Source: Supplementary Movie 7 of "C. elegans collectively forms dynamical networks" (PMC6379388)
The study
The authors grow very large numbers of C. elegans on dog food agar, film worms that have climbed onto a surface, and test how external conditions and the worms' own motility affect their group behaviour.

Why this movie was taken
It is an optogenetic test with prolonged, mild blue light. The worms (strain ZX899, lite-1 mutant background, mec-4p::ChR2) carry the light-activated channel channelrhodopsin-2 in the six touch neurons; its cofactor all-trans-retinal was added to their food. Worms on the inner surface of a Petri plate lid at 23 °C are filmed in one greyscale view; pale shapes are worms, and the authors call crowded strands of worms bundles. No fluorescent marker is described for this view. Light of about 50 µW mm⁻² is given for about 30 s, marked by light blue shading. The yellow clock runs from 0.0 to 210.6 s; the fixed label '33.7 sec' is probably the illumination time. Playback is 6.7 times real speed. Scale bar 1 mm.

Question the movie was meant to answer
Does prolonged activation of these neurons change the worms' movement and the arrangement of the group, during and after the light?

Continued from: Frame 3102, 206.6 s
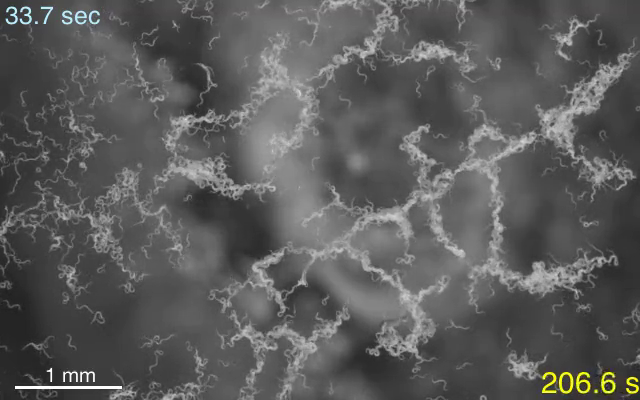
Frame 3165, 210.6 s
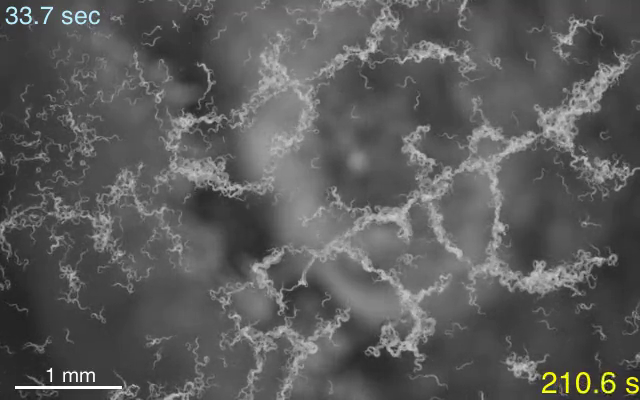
The worms end the movie, about 169 s after light-off, in the same loosened state: the diagonal strand and lower-right trunk keep their courses, while individuals along them go on bending and curling. Even now they make contacts. In the upper-left cluster, worms at the foot of the upper arm meet the thick lower arm by about 208.6 s and stay joined, whereas a small isolated arc above them turns from smooth to wavy. Continued slow crawling therefore still brings worms together, but their shared film probably aligns them less firmly.

Over the whole movie, the clearest effect coincides with illumination: within about 2 s the worms move more, and thick bundles then buckle and fray into a thin mesh, probably because touch-neuron drive sets many worms moving at once. Movement passes its peak and coarsening begins before the light ends; movement returns to its unlit level about 25 to 30 s afterwards and then falls below it, while strands draw in and thicken until about 165 s. The original bundles never return. The companion recording without retinal shows no such collapse after brief pulses, but without an equally long unlit or no-retinal recording, lasting neural effects on the late curling cannot be separated from drying.

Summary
The worms undulate while shared water films probably pull neighbours into aligned bundles, so group shape reflects a contest between crawling and capillary adhesion. Before the light (0 to 7.2 s), three thick bundles held their courses, with quiet cores and individuals joining and leaving at the edges. Blue light came on between 7.2 and 7.6 s, probably depolarizing the touch neurons and, through command interneurons, changing locomotion in many worms at once. Within about 2 s the worms' arrangement changed faster, by 9.6 to 12 s the bundles kinked, by 16 to 21 s they frayed, and by 25 to 34 s the worms formed a thin, branching mesh. Movement peaked at about 27 s (about 2.7 times the unlit rate of change) and was already waning, with strands consolidating, before the light ended between 41.2 and 41.6 s. It decayed smoothly to the unlit level by about 65 to 70 s and to about half the unlit crawling speed by 110 to 130 s. Meanwhile free ends made and lost links, but total strand length shrank steadily from about 61 to 37 mm by 166 s, with local thickening. From about 136 s worms curled and loosened, first in the lower-left cluster and later along the main strands. At 210.6 s the original thick bundles were still absent.

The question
The movie answers largely yes. The arrangement clearly changes during illumination: compact bundles at 0 and 7.6 s become a dispersed mesh by 34.0 s, far beyond the unlit edge turnover. Movement rises with it, although individual reversals cannot be resolved. After the light, the worms neither freeze nor promptly regroup: isolated worms move at about 0.03 mm/s at 42 to 47 s, 0.02 mm/s (the unlit speed) at 62 to 70 s and 0.01 mm/s after 110 s. The network coarsens to 166 s, then loosens (179.8 to 210.6 s), ending in a different structure. The companion recording without retinal shows no response to stronger pulses of up to 2 s over 134 s, whereas 1 to 2 s pulses with retinal raise movement; this supports a channelrhodopsin-2 effect. That control received less total light than this experiment, and the late curling needs a no-retinal or unlit recording of equal length.

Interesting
First, heightened movement outlasts the light by roughly 25 to 30 s and fades without a break at light-off. In other work mechanical stimulation causes 1 to 2 min of locomotor arousal through FLP-20 from mechanosensory neurons (PMC6162336), so the touch neurons may leave a peptide-driven state behind. I am confident of the time course, and the cause is a guess. Repeat with flp-20 mutants and vary light duration.

Second, movement wanes and strands consolidate during the light's last 14 s. Declining channelrhodopsin-2 current or habituation could explain the slowing. My confidence is high for the timing and low for the cause. Track single worms and image touch-neuron calcium during long light.

Third, the group never fully leaves its old tracks. The former bundle area holds about 17 to 20% of worm-covered surface from 30 s to the end, against about 10% expected by chance, so the diagonal strand and lower-right trunk reflect worms that stayed near as much as regrouping. Wet tracks could also hold them. Map worm density and rewet or dry selected tracks.

Fourth, worms curl and bundles roughen late, beginning in a sparse region, while isolated worms crawl slowly. A thinning film could replace neighbour adhesion with self-adhesion, though altered bending is possible. The change is clear; drying is a guess. Compare controlled humidities with and without light, measuring film thickness and body curvature.

